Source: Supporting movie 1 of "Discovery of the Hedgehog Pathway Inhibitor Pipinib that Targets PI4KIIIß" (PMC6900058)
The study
The authors study Pipinib, a small molecule picked from a cell-based screen on Hedgehog signalling. They ask what it acts on in cells, and use live imaging of fluorescent sensors to follow the lipid PI4P, including at the Golgi.

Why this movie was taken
It is a solvent control (DMSO, no Pipinib) and shows the Golgi marker channel. Mouse NIH/3T3 fibroblasts were transfected with GT-CFP (β1,4-galactosyltransferase fused to CFP, shown in cyan), which labels the Golgi. It reports where the Golgi is, not PI4P. A companion movie shows the PI4P sensor YFP-PH(FAPP1) with DMSO; two others show the same markers with 30 µM Pipinib. Single panel, 24 frames. The printed clock runs from -10:05 to 16:20 (read as min:s, about 69 s per frame), with time zero taken as the addition; the label "DMSO" is absent from the first frame and present in the last. Scale bar 10 µm.

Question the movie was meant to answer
Does the Golgi marker change in shape, position or brightness over time, before and after DMSO is added?

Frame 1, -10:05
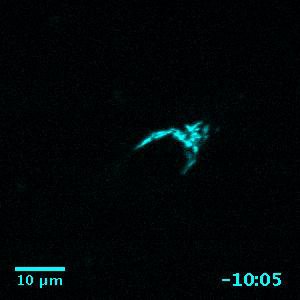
This NIH/3T3 fibroblast keeps its Golgi as one connected ribbon, about 15 µm from end to end, and GT-CFP marks where those membranes lie. Galactosyltransferase is a transmembrane enzyme of the trans cisternae that adds galactose to passing glycoproteins. In mammalian cells generally, stacks are linked sideways by tubules and gathered near the centrosome by dynein moving along microtubules, while matrix proteins such as GRASPs and golgins tether them. Residents like this enzyme are held in place by continual retrieval as cargo flows through.

The same membranes carry PI4P, made there by PI4-kinases, which recruits adaptors and lipid-transfer proteins for export toward the cell surface. GT-CFP does not read that lipid; it supplies the map against which the PI4P sensor can be judged. This cell will receive only solvent, so it tests whether DMSO, handling or repeated illumination alone disturbs the organelle.

Ten minutes before addition, the Golgi looks intact: a tapering arm joins a denser knot of short elements, and a fainter arm bends back, together curving around an unlabelled space that is probably the nucleus. Almost no marker lies elsewhere, arguing against dispersal or large-scale retention in the ER. The small separate-looking pieces beside the knot may connect outside this optical plane.

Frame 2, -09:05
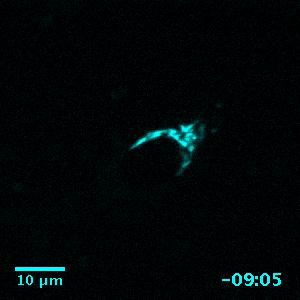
The Golgi ribbon remodels locally while its overall architecture holds, so this is the organelle's resting behaviour nine minutes before any solvent arrives. Both arms and the knot keep their arrangement, and the long arm now follows a smoother curve. The whole ribbon sits about 1 µm to one side of where it was, but the surrounding cytoplasm, seen with the PI4P sensor in the companion recording of this cell, moves with it, so a stage shift is likelier than motor-driven transport.

Within the knot, the short elements regroup, and the outermost pieces lose much of their GT-CFP signal. Those membranes have probably tilted or slipped out of the focal plane, since the main ribbon stays bright, which argues against general bleaching.

Two puncta lie beyond the knot. The nearer one was already present and keeps its place beside the ribbon. The farther one, a few micrometres out, may be a carrier on its way in: a minute earlier a fainter punctum lay about 4 µm farther along the same side of the cell, also marked by the PI4P sensor. That would be a net 0.07 µm/s toward the Golgi, slow for continuous motor transport, and two frames cannot prove it is the same particle.

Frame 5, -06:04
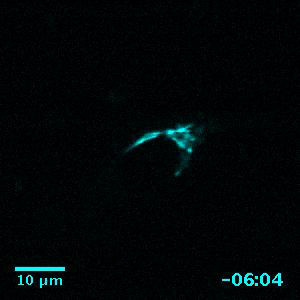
The Golgi keeps its ribbon layout, still before any DMSO, but GT-CFP signal falls by more than a quarter, mostly in the last minute. The dimming is uneven: the knot's outer elements and the side arm fade most, while its junctions and the long arm's core stay bright. A slight focus change, or the ribbon tilting through the optical plane, is the likeliest cause, and the PI4P sensor imaged in this same cell in the companion movie dims at the same moment. Bleaching should be steadier and more uniform, and loss of the enzyme to the ER should brighten the surrounding cytoplasm, which stays dark.

Some real remodelling probably accompanies this. The knot opens into a looser mesh, and the long arm tapers to a finer, dimmer tip. That tip has not grown: the whole cell has shifted by about 1 µm, and once this is removed the tip lies where it did a minute before. A thin, dim neck now joins the arm to the knot; it could be a narrow tubular bridge or a link leaving focus, so it is not evidence of fission.

The far punctum was gone within a minute and the nearer one is no longer distinct, so neither shows sustained Golgi dispersal.

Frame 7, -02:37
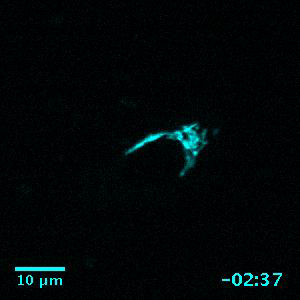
The Golgi is still an intact ribbon shortly before the addition, and its GT-CFP signal has recovered, mostly by -03:37. The knot's outer elements and the side arm regain the most signal, as expected if membranes that had left the optical plane are back in it. Bleached CFP would not recover this way, and new synthesis could hardly replenish it so fast and unevenly, so the earlier dip was mainly optical.

The long arm has meanwhile moved outward: its tip, now blunt, lies about 1 µm farther from the knot than at -06:04. The PI4P sensor in this cell shows the same advance and the side arm's end stays put, so drift cannot explain it. Membrane is probably being drawn or slid along microtubules beside the nucleus, although a tilt of the arm could contribute. The neck joining arm and knot has regained about half as much signal again and is continuous, though still dimmer than the arm, which further argues against fission.

Over the last minute the knot resolves into a mesh around a small gap, suggesting modest rearrangement of linked elements. The punctum beyond it is back in its earlier place relative to the ribbon, so it is more likely a peripheral Golgi element than a passing carrier.

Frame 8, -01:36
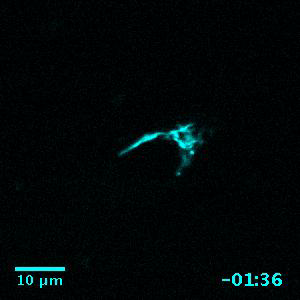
The Golgi remains a connected ribbon in the last stretch before addition, and its outer membranes again lose GT-CFP signal while the core keeps it. The knot's outermost elements and the side arm dim, but the long arm stays bright, with a thin, continuous bridge to the knot. The same regions faded and recovered earlier, so they probably lie at the edge of the optical plane. The cytoplasm is still dark, so the enzyme is not visibly redistributing to the ER.

The long arm keeps creeping outward, its tip gaining roughly another 0.5 µm, which the PI4P sensor in this cell also shows. The slow lengthening since -06:04 is therefore spontaneous, probably microtubule-based, and owes nothing to solvent.

The gap within the knot persists and its rim is clearer, which supports a real opening in the mesh of linked membranes. As the side arm fades, compact foci stand out at its base and tip. Both were already present, so they are more likely thicker or end-on Golgi membrane than newly formed vesicles. The punctum beyond the knot becomes barely detectable.

The whole cell shares the roughly 1 µm displacement, so it is a stage movement. This variability without solvent sets the baseline for judging DMSO.

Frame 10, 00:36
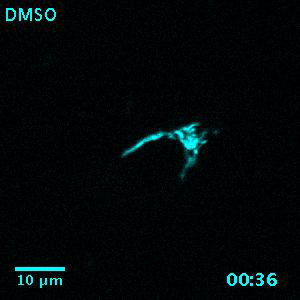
The Golgi meets DMSO without losing its ribbon architecture: 36 s after addition, the long arm, knot and side arm are still joined, and GT-CFP stays confined to them. The surrounding cytoplasm remains dark, so the enzyme shows no sign of release to the ER or scattering into fragments. DMSO crosses membranes within seconds, but half a minute is too early to exclude a slower effect.

The knot does reorganise. Its gap was already crossed by bright elements a minute earlier, before addition, and has now given way to a compact mass with short projections along its outer side. Linked cisternae and tubules probably shifted together, though a small focus change during addition could contribute. The opening I called real was therefore short-lived at best.

The side arm's tip loses its bright focus and the outlying punctum reappears faintly, both within the pre-addition variability. The bridge to the long arm is thin and uneven but still traceable, so fission is not supported.

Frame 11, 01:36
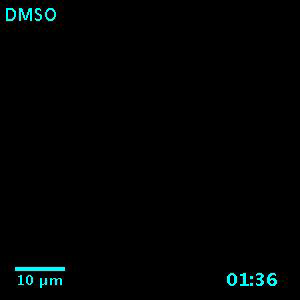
The Golgi cannot be read at this moment: GT-CFP vanishes from the long arm, knot and side arm together, and the faint background and detector noise vanish with it. That points to a blank exposure, perhaps a shutter or acquisition gap linked to handling, rather than to anything the cell did.

No plausible Golgi response fits. Enzyme returning to the ER would spread as a dim reticular haze. In other cells, even brefeldin A, which drives that return, takes minutes and passes through a tubulating stage. Fragmentation would leave scattered bright elements, and bleaching or loss of focus would still leave background noise.

The ribbon therefore probably persists unseen, but this frame neither supports nor weakens the view that DMSO is harmless. The next exposure with signal will be the test: an arm and knot in similar arrangement would confirm a gap in recording, since a ribbon could hardly disassemble and rebuild within a minute or so.

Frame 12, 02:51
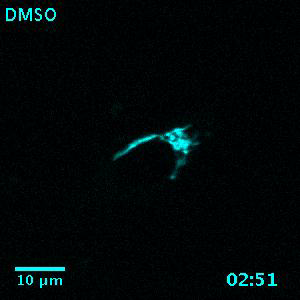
The Golgi ribbon has come through the first three minutes of DMSO intact: GT-CFP again marks the long arm, knot and side arm in the arrangement seen at 36 s. A ribbon could hardly disassemble and rebuild so exactly in this time, so the blank exposure was a recording gap. The signal remains strong and the cytoplasm dark, so neither marked bleaching nor release of enzyme to the ER is evident.

Local remodelling continues. The knot now holds a compact, rounded element partly ringed by small gaps, probably a cisterna or tubule seen end-on within the mesh. Short, thin processes reach from its outer side; they could be Golgi tubules drawn along microtubules, but one exposure cannot show extension. The side arm again ends in a bright focus, a feature that came and went before.

The bridge to the long arm is thin, dim and beaded. It may be a narrow tubular link or partly out of focus, so continuity there is less certain, though the two parts have not separated.

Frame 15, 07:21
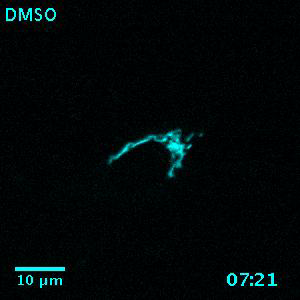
The Golgi keeps its single-ribbon architecture more than seven minutes into DMSO, and the GT-CFP link between long arm and knot is now traceable throughout, easing the doubt I raised at 02:51. The ribbon barely changes until 03:51, then looks different at 06:20 and largely holds that form. The long arm becomes thinner and kinked, the knot looser and the side arm much brighter. A shifted focal plane, probably a refocus in the longer recording gap, is the main cause: in the companion recording of this cell, the PI4P sensor's outline of the nucleus fades at the same step while the cell's footprint broadens, as if the plane had moved toward the substrate. Slow remodelling over those minutes may contribute.

Short rods and a punctum now stand clear beyond the knot, apparently detached. The punctum occupies the same place beside the ribbon as the faint one seen on and off since before addition, so it is a lasting peripheral Golgi element, probably tethered, rather than a fast carrier or a new fragment. The rods hold their places for the last minute and probably include the knot's earlier outer elements, now sharper. Local scission remains possible, but widespread fragmentation is not seen. The cytoplasm stays dark, giving no sign of enzyme returning to the ER.

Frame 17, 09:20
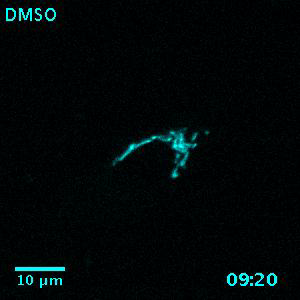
The Golgi is still one ribbon nine minutes into DMSO, and its most visible change is a steady loosening of the knot. The compact mass of GT-CFP opens over two minutes into a lattice of short strands, and the side arm separates more clearly into two, one of them beaded. Linked cisternae and tubules are probably sliding apart while staying joined, though a slight focal change could also unmask the gaps. The knot's core dims while foci along the long arm stay bright, so uniform bleaching does not explain it.

The rod nearest the knot now connects to it by a short bridge, so my description of it as detached was probably wrong. The other rod and the punctum hold their places relative to the ribbon, strengthening the case for peripheral Golgi elements over travelling carriers. The whole ribbon shifts about 1 µm in the last minute, probably drift. The cytoplasm stays dark, so solvent has caused neither visible dispersal nor enzyme return to the ER.

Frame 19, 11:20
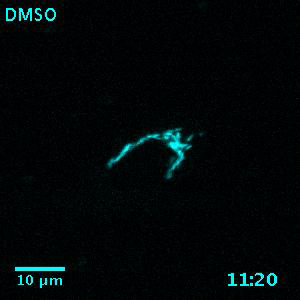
The Golgi stays a single ribbon eleven minutes into DMSO, and the loosening I called steady at 09:20 does not continue: the knot's core regains strong GT-CFP signal where it meets the side arm. The side arm, two separated strands at 09:20, now reads as one continuous strand with only a faint haze where the inner one lay. The inner strand had already shortened a minute earlier, but it has probably slipped toward the edge of the optical plane rather than merged, because the PI4P sensor imaged in this same cell still shows it as a separate, dimmer strand.

Focus probably shifted in the last minute, since the long arm's tip brightens while the side arm's end focus, the outlying rod and the punctum dim. That mix fits neither bleaching nor loss of enzyme, and the cytoplasm stays dark. The rod and punctum keep their places beside the ribbon, as tethered elements would. The attached projection now looks forked, probably two short tubules. The whole ribbon again shifts about 1 µm together with the rest of the cell, a stage movement.

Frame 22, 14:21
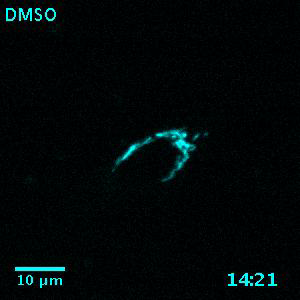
The Golgi remains one ribbon fourteen minutes into DMSO, while its side arm grows longer and thinner. The arm's blunt end becomes a fine tip bent toward the long arm, gaining roughly 2 µm by 13:21 and then holding; the PI4P sensor in this cell follows the same extension. A stage shift moves the whole ribbon but cannot lengthen one arm, so microtubule motors may be drawing membrane out along the nucleus, or more of the arm may have tilted into the optical plane. The long arm's tip also tapers and reaches about 1 µm farther, which focus alone could explain.

GT-CFP falls to near background at a short neck midway along the long arm. This link was also weak at 12:20 and only partly refilled at 13:21. The PI4P sensor thins at the same neck but still crosses it, so a narrow or out-of-plane tubular bridge is likelier than fission. The forked projection now curves into a small loop, perhaps because two tubules have met or overlap. The rod and punctum persist beside the knot and the cytoplasm stays dark, so neither fragmentation nor enzyme return to the ER is apparent.

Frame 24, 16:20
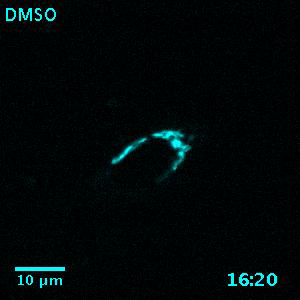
The Golgi ends the recording sixteen minutes into DMSO with its knot and two arms still in one juxtaposed array, but continuity along the long arm is now less certain. The neck that dimmed at 14:21 stays nearly empty of GT-CFP for two more minutes, and the PI4P sensor in this cell fades there too, so the membrane itself has thinned, left the plane or parted, rather than just losing enzyme. My preference for a bridge over fission has weakened. The two segments remain aligned end to end, as a thin or out-of-plane tubule would hold them, yet a local break is possible.

Both arm ends, the outlying rod and the punctum fade together while the knot and the rest of the long arm stay bright. The side arm still reaches as far as at 14:21, only more dimly, so the organelle's periphery has probably left the optical plane. The long arm's blunt tip need not mean retraction, and bleaching would be more uniform.

Only faint haze lies beyond the long arm's tip, without a reticular ER pattern. In this cell, solvent and imaging therefore leave shape and brightness fluctuating locally, as before addition, without visible Golgi dispersal.

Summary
In fibroblasts, Golgi stacks are linked into a ribbon, generally held near the nucleus by microtubules, dynein and tethering proteins. GT-CFP marks its trans membranes, where galactosyltransferase is retained by continual retrieval. This cell starts at -10:05 with a tapering long arm, a dense knot and a fainter side arm. Before addition, the knot opens and regroups, and peripheral elements fade and recover by -02:37, probably through focus changes. The long arm's tip also creeps outward by nearly 2 µm between -06:04 and -01:36.

After DMSO, the ribbon remains at 00:36. The exposure at 01:36 is blank, but the same arrangement returns at 02:51, so the marker was not lost. Between 03:51 and 06:20 the long arm thins and kinks, mainly because the focal plane changed. The knot loosens by 09:20, then its core brightens by 11:20. The side arm lengthens by about 2 µm by 13:21, and a neck in the long arm nearly empties from 14:21 to 16:20. By the end the array is a smoother arc around the nucleus, with no visible dispersal or ER pattern.

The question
Partly. The marker changes in shape, position and brightness both before and after DMSO, but remains one compact perinuclear array. The frames at -10:05, -02:37, 09:20 and 16:20 show this; 01:36 carries no information. Summed GT-CFP in the last five frames averages only about 7% below the pre-addition frames (leaving out the dip at -06:04), well inside the pre-addition swings. Local fluctuations mostly fit focus changes, since the PI4P sensor filmed in this same cell shares the dip at -06:04 and loses the nuclear outline at 06:20. The repeated 1 µm sideways jumps are shared by the cytoplasm, so they are stage movements. Shape does differ by the end: the knot is more compact, the side arm longer and the long arm interrupted. These differences could be spontaneous remodelling, tilt through the optical plane or a slow solvent effect, but an arm also lengthened before DMSO, which favours the first. One cell in one plane cannot separate them, and this channel says nothing about PI4P.

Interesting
First, the long arm's neck may be a stretched tubular bridge or a break. GT-CFP fades at 12:20, partly returns at 13:21 and is near background by 15:20 and 16:20. The PI4P sensor fades there too but less completely, so the change is in the membrane or its focus, not in the enzyme alone. I favour a bridge, with low confidence; z-stacks and photobleaching one segment would test whether enzyme still exchanges.

Second, both arms lengthen by about 2 µm at different times, the long one before DMSO and the side one after it, and the branched knot becomes a smoother arc along the nucleus. Microtubule motors or nuclear rotation could reshape it. The change in outline is clear, but its cause is uncertain. Volumetric imaging with nuclear and microtubule labels, with and without nocodazole or dynein inhibition, would help.

Third, a punctum keeps the same place beside the knot from -10:05 to 14:21, through repeated fading, and a rod stands beside it from 06:20. This suggests tethered peripheral Golgi rather than travelling carriers or new fragments. I am confident that they are stationary, less so that they are separate. Faster z-stacks with cis-Golgi and centrosome markers, or correlative electron microscopy, could reveal their connections.

